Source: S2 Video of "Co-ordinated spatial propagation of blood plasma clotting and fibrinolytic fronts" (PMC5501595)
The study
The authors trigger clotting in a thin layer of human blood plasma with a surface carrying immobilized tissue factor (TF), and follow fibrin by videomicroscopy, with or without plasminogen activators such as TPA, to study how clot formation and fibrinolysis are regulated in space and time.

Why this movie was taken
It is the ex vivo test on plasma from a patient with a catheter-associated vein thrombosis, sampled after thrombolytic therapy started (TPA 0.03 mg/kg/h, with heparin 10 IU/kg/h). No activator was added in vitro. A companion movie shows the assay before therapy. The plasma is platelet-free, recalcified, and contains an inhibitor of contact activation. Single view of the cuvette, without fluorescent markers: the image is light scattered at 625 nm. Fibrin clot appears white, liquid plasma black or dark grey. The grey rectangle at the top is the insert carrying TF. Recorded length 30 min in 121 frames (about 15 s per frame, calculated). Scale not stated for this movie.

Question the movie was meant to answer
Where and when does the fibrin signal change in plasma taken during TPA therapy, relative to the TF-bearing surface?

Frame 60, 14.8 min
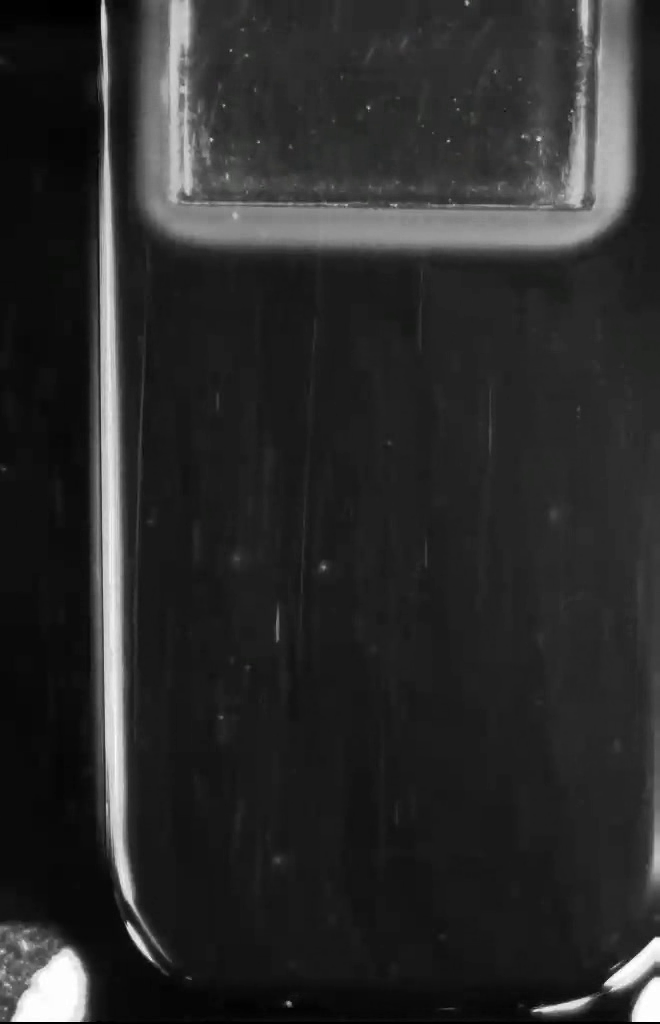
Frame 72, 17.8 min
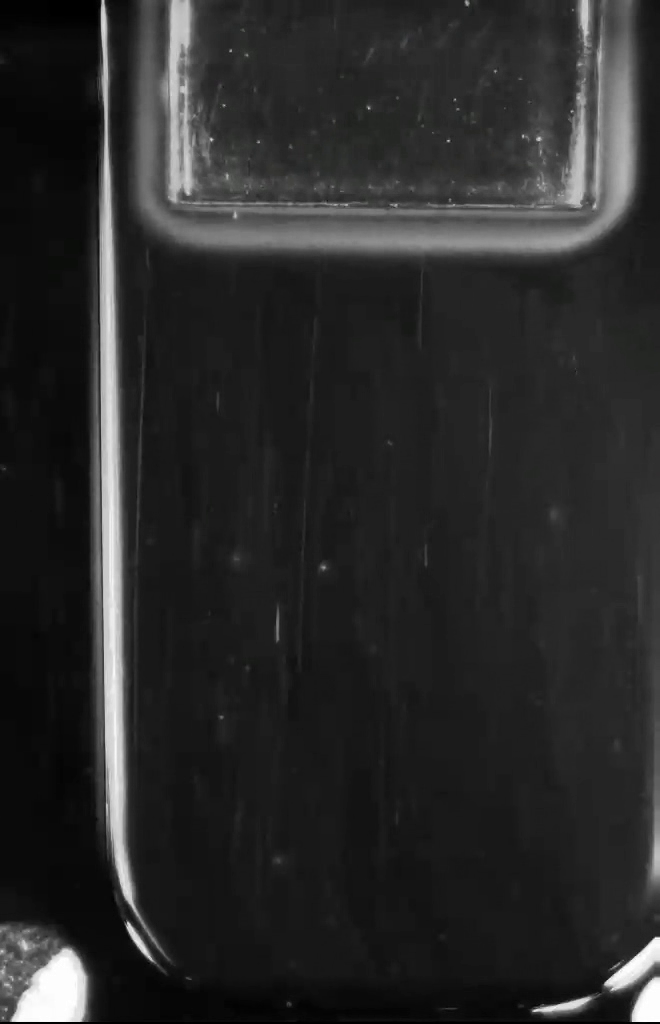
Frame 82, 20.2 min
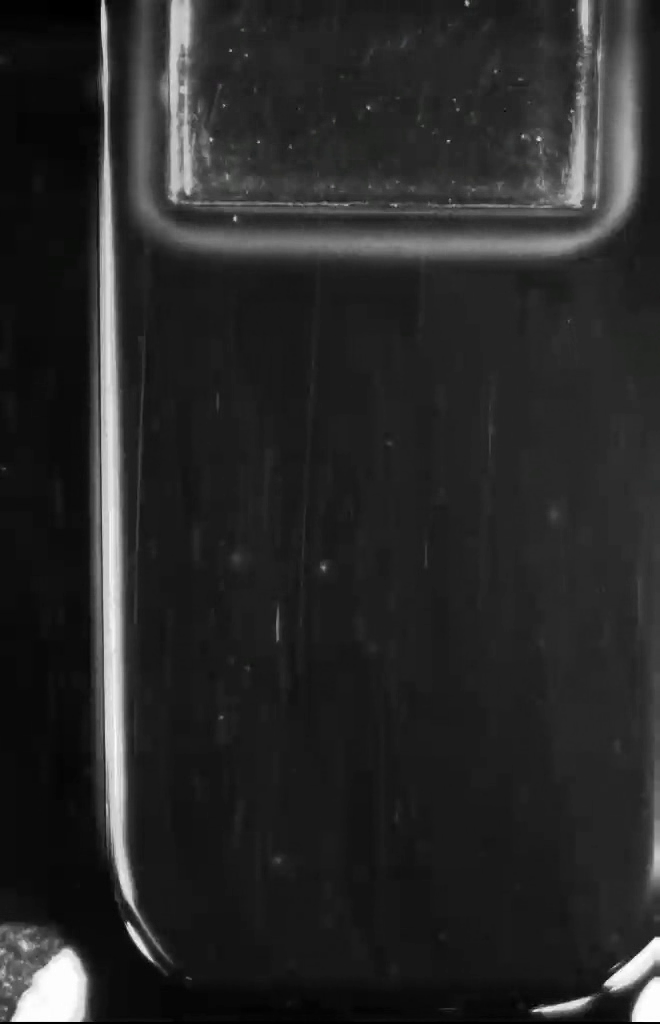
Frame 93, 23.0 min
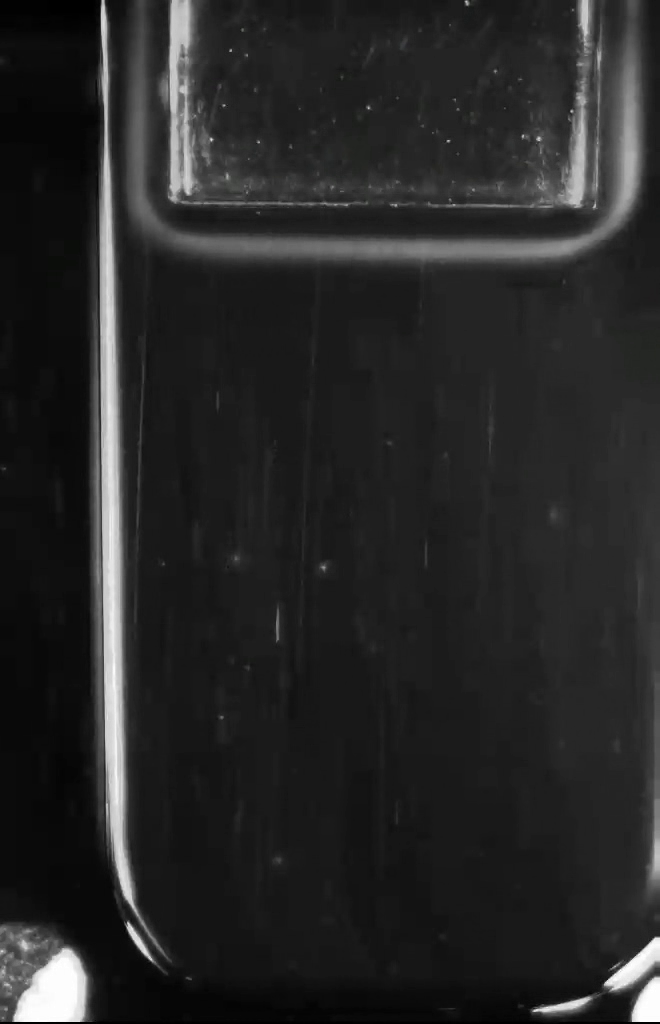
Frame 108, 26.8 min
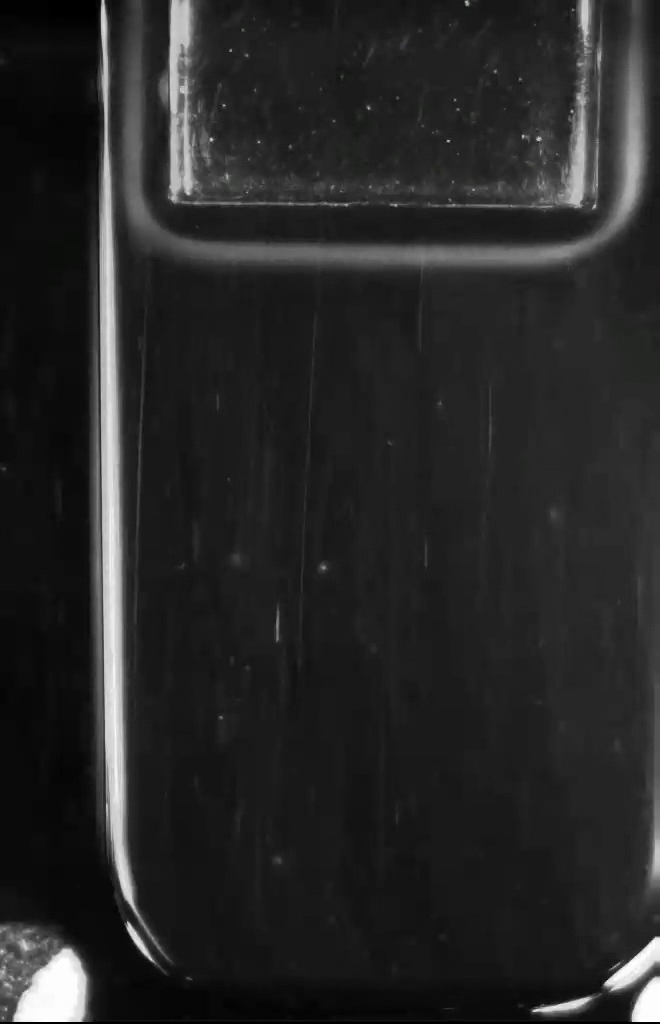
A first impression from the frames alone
The clotting front keeps a low, nearly steady pace through lysis and after its fibrin link to TF has gone. Seen: the outer edge advances in small steps from about 15 min to 30 min, with no obvious jump or stop when inner fibrin starts to fade (about 15.5 min) or when the zone beside TF is nearly clear (20-23 min). Established: spatial clotting can propagate away from TF through feedback involving factors XI, IX and VIII. Inference: the front may have entered a slow self-sustained regime independent of TF and of the fibrin behind it. A burst of thrombin released from dissolving fibrin would predict acceleration, which is not apparent. Steady motion under heparin is also unexpected if the front were only fading diffusion of thrombin from TF. Diffusion through the cleared liquid still connects TF with the shell, so isolation is not proven.

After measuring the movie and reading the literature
Clot edge keeps creeping while its core dissolves
In plasma from one patient on a clot-dissolving drug, the outer edge of the clot kept moving outward at a slow, nearly constant pace after the fibrin joining it to the starting surface had dissolved; the source paper already plots clots growing on through dissolution, and this test is routinely read in that late steady phase.

Mechanism is untested: late tissue-factor block, anti-factor XIa and thrombin imaging cannot be done on these movies. What can be measured holds up. The outer clot edge slows steeply during the first quarter hour, then advances at about 1.1-1.4 px/min to the end. From 15 to 30 min curvature is zero or slightly positive, and a line fits better than a square root. Lysis is first detectable at 15.5 min, and fibrin beside the tissue-factor surface falls below half at 19 min. A trapped particle comes loose at about 20 min, so the gap is liquid. Through this the edge neither jumps nor stops. The outer flank keeps its width, as a travelling front would. Both sides also advance, so the shell is not merely sinking, although a small downward contribution is possible.

Several measurements temper the word steady. A square root describes 2-30 min far better than one line, and at the 20% threshold its early extrapolation comes within 1 px of the final position, though it misses by 5 px at half-peak. A small dip at 15-18 min appears at one edge definition and not another. The right side front is slower than the bottom. Fifteen minutes cannot separate a constant-speed wave from slow residual deceleration.

In 4 of 4 tracked lysed movies, this one included, the front advances through lysis; S6 agrees by eye. Late pace is not uniform: 2 of the 4 do not slow (this one and S5), and S3 and S4 do. The unlysed pre-therapy control slows. No consistent speed response to lysis appears, and nothing supports a thrombin burst.

The likeliest account is ordinary. This assay's routine stationary velocity is taken 15-25 min after the lag, and heparin lowers growth velocity. Propagation away from tissue factor is attributed to factor XI feedback, with factor IXa diffusing far. Slow, steady motion under heparin is therefore not surprising. That the front outlives the fibrin behind it is seen; that it no longer needs tissue factor is inference, since the liquid gap still connects them. The paper's finding that TPA leaves growth velocity unchanged covers only the first five minutes.

The source paper already contains the phenomenon. Fig 4A plots a growth front running almost straight through lysis onset, and Figs 1, 4C and 5 show growth continuing during lysis. The text calls both waves self-sustaining and describes detachment from the surface. Only a late-speed fit for this one patient sample is left as new.

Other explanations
1. Diffusion of factors (FIXa, thrombin) from TF with slow residual deceleration. For: square root fits 2-30 min far better than a line and predicts the 30-min 20% position within 1 px; S1, S3 and S4 are still slowing after 15 min. Against: here late curvature is zero or slightly positive, the flank does not broaden, and the half-peak prediction is 5 px short. About 25%; 15 min of track cannot settle it.
2. Thrombin burst from dissolving fibrin. Predicts acceleration at lysis onset. Not seen here, nor in S3. S5 quickens only from about 15 min, long after its lysis onset at 6.3 min. S4 cannot be judged near onset (its two thresholds disagree). A small release that merely offsets slowing is not excluded. About 5-8%.
3. Sinking of the freed shell. The side fronts advance too and the bottom edge keeps the pace it had while attached, so not the main cause. Against dismissal: bottom/right speed ratio is nearer 1 early (2.49/2.39 at 4-8 min) than late (1.36/0.92 at 25-30 min), so a small downward addition is possible; wall proximity on the right explains this equally well. About 5% as main cause.
4. Threshold, compression or drift artefact. Six edge definitions, keyframes and drift tested; explains the small steps, not the motion.

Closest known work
PMC5501595 (opened; the source and nearest paper): same assay, growth continuing through lysis plotted for TPA, UPA and SK, self-sustaining waves claimed. Left as new: only a late-speed fit for this one patient sample.
PMC6023127 (opened by passages): defines stationary velocity at Tlag+15 to +25 min; heparin lowers growth velocity. No lysis.
PMC12758956 (opened by passages): TF-independent, FXI-dependent propagation stated; LMW heparin strongly lowers the stationary rate and the thrombin wave. No lysis.
PMC3909194 (abstract only): isolated activator-independent clots need FIXa and FXIa. Different geometry.
PMC3512051 and PMC1367302 could not be opened; leads only.

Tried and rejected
Jump or stop at lysis onset: not found; the 15-18 min dip disappears with the half-peak edge. Link between end of slowing and lysis onset: not supported, late curvature differs in sign among S3, S4, S5. Sag: rejected as main cause. Drift and keyframe steps: rejected. S6 was not tracked (insert and front outside the fitted window, bright background); judged from kymograph and frames. S4 half-peak edge before about 13 min is unreliable. The first multi-movie script crashed in S4 at the half-peak edge and was rewritten.

